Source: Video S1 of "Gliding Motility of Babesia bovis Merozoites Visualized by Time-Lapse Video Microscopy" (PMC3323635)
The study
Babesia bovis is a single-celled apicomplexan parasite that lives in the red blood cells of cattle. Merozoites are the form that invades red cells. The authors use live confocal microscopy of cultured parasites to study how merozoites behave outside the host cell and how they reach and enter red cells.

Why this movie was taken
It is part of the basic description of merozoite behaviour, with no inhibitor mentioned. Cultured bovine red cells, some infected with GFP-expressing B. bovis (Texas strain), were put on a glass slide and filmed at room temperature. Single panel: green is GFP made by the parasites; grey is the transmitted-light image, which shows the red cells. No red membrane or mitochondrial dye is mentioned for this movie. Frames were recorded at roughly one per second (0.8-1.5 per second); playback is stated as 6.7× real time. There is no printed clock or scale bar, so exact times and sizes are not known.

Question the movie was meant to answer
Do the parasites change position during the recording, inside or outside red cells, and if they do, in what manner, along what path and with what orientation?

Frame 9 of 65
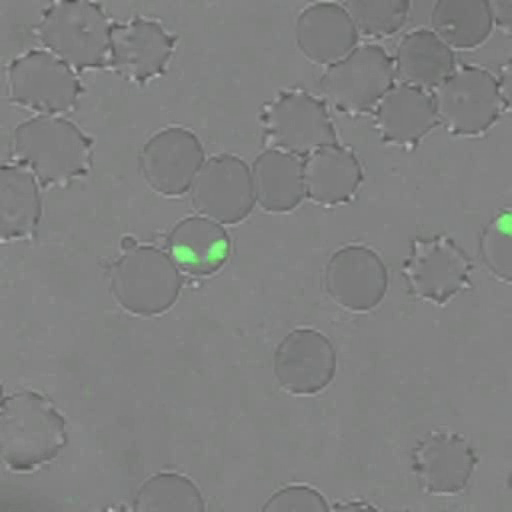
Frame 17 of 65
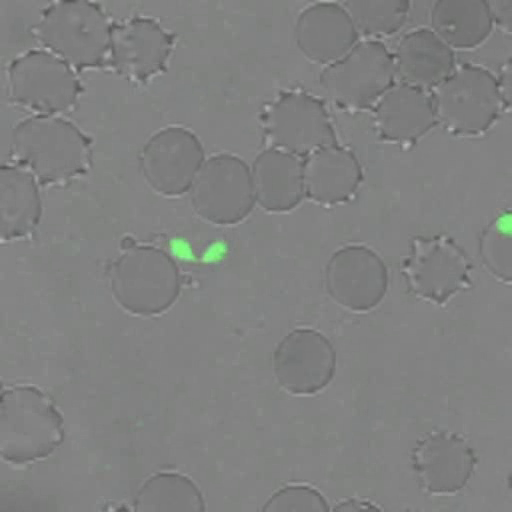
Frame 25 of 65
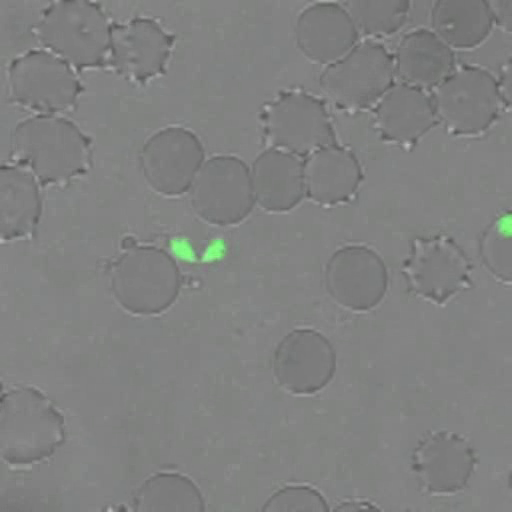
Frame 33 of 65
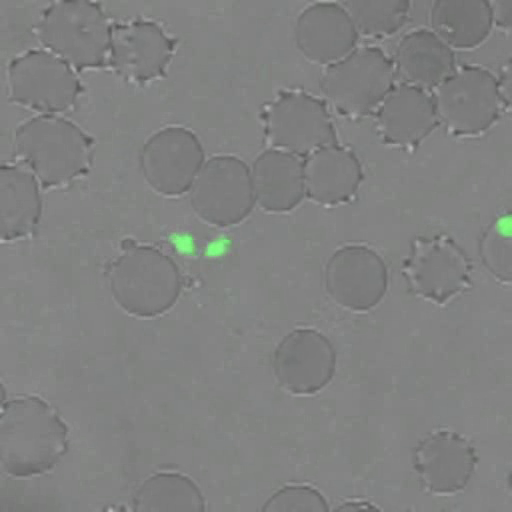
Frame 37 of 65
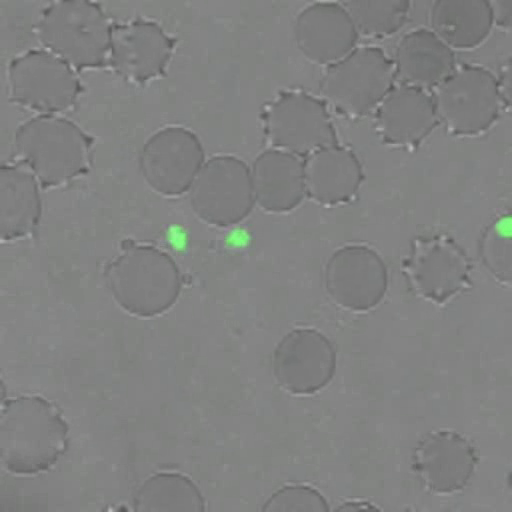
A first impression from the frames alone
Long pause between host lysis and separation, with the narrow ends staying together. Seen: the host outline is gone by about frame 15, yet the V persists until about frames 31-33, nearly 20 frames, with little displacement and the narrow ends almost touching. Both then leave within a few frames. Known: daughters in Babesia remain joined basally before separation (PMC7289922), and B. divergens needs motility to leave a permeabilised cell but not to lyse it (PMC10002801). Inference: a persistent basal link, a trapping ghost, or a late motor switch could be the rate-limiting step. The breaking of the link might itself set the time of departure.

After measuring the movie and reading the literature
Sister parasites linger together after host cell bursts
In one of three filmed escapes, two sister Babesia parasites sat almost still in a V for about 20 frames (roughly 13 seconds) after their red cell lost its contents; the other two pairs parted within about three frames, and what sets the wait was not tested.

The cause of this pause cannot be tested here: the movie has no marker for host membrane, basal complex, calcium or motor. The pause itself is real, in one of three filmed egress events. The host red cell loses its outline between frames 12 and 13. The two sister merozoites shift slightly, their narrow ends come closer, and they remain in a V for about 20 frames, moving no more than they did inside the intact cell; the same tracking finds clear gliding later. The V opens at frames 33-35. Matching to Fig. 1 puts the wait near 13 s (inference).

It does not repeat as such. In S3 and S4 the V breaks two to three frames after lysis. What does recur, in both, is one sister staying on after the other has gone: some five frames in S3, about eighteen in S4. So separation alone does not launch a merozoite, which counts against link-breaking as a general trigger. It does not exclude a link in S1, where the tips stay close and both sisters leave almost together. Green signal between the tips is no more than blur predicts.

I prefer the ordinary account, at about 45%: lysis and sustained gliding are separate steps, and these parasites move in stop-start fashion. After separating, the S1 sisters pause four more times, and the lone S4 sister sits for at least 13 frames. The paper says that merozoites pause. Against this, the later S1 pauses are only 4-7 frames, and the near-joint departure is not explained.

A ghost is next, at about 30%. In S3, the only event with dyed host membrane, the cell loses refractile contrast while its red envelope keeps its area to the end, and one of two merozoites pushes out a red bud before release. So an outline lost in transmitted light need not mean that the membrane is gone. No ghost is visible in S1 or S4. A link is about 20%.

In print, Fig. 1 already shows the V with and without the host outline, unremarked. The nearest paper that I opened, PMC6148197, reports B. divergens pairs leaving still attached, then trapped, joined or parting. PMC12872469 times permeabilisation to escape at about 1 s, with wide scatter. What is left as new is one measured, longer wait in B. bovis. Many events with dyed host membrane and a basal marker would decide the cause.

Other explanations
1. Held by a host ghost (about 30%). FOR: in the one event with a membrane dye (S3) the cell loses refractile contrast at frame 8 (grey SD 12.4 to 6.6), yet the red envelope keeps its area (2,956 px at frame 7, 3,376 at 8, 3,176 at 96). One of its two merozoites lingers at the rim and pushes out a red bud before release at 17-18. AGAINST: 1 of 2 merozoites in 1 of 3 events; no ghost is visible in S1 or S4; S1 sisters neither probe nor deform anything; parasites also pause where there is no host.
2. Basal link whose breaking times departure (about 20%). FOR: in 3 of 3 events tips come closer at lysis, gap 11-13 to 7 px; in S1 they stay close for 20 frames and both then leave almost together; in S4 they stay within about 10 px to frame 42 as the bodies turn. AGAINST: no GFP bridge beyond blur; in S3 and S4 one sister stays well after separation; the left S1 sister creeps before the gap opens. A non-GFP link is untestable.
3. Artefact (<2%): S1 has no repeated frames. S4 has repeats at 5-7 and 30, before its egress.
4. Rounding or focus change at lysis may explain the closer tips, since GFP area rises too. Not a cause of the wait.

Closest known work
PMC6148197 (opened, passages; B. divergens, 265 infected cells): nearest. Paired pyriforms can exit still attached, then become trapped by the outer membrane, stay attached, or detach into two merozoites; sisters leave together or in turn. New here: only a measured pause of one B. bovis pair between host lysis and separation.
PMC12872469 (opened, passages; B. divergens): permeabilisation to escape 1 +/- 2.4 s (n=28); cytochalasin D-treated parasites still permeabilise. The S1 wait is longer, in another species, uninduced and at room temperature.
PMC7289922 (opened, passages): V-oriented Babesia daughters and basal ends still connected, by electron microscopy; no egress timing.
PMC8379152 (opened, passages): B. bovis time-lapse at 30 s intervals, too coarse.
PMC10002801 (not opened; abstract opening seen): preprint of PMC12872469.

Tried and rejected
GFP bridge: within blur. Ghost in S1: none seen. Ghost as first choice: held in an earlier draft and lowered, because it is shown in 1 of 3 events and pauses also occur away from the host. Automatic circle fits of the S1 host were weak, so I use only the step at frames 12/13 and the images. Dark vesicle beside the left parasite at frames 34-35: dark also at frames 13 and 40, so not tied to release. Residual body: the speck is real but unidentified. Converting S3 and S4 frames to seconds needs an assumed file rate, so I give frames only.

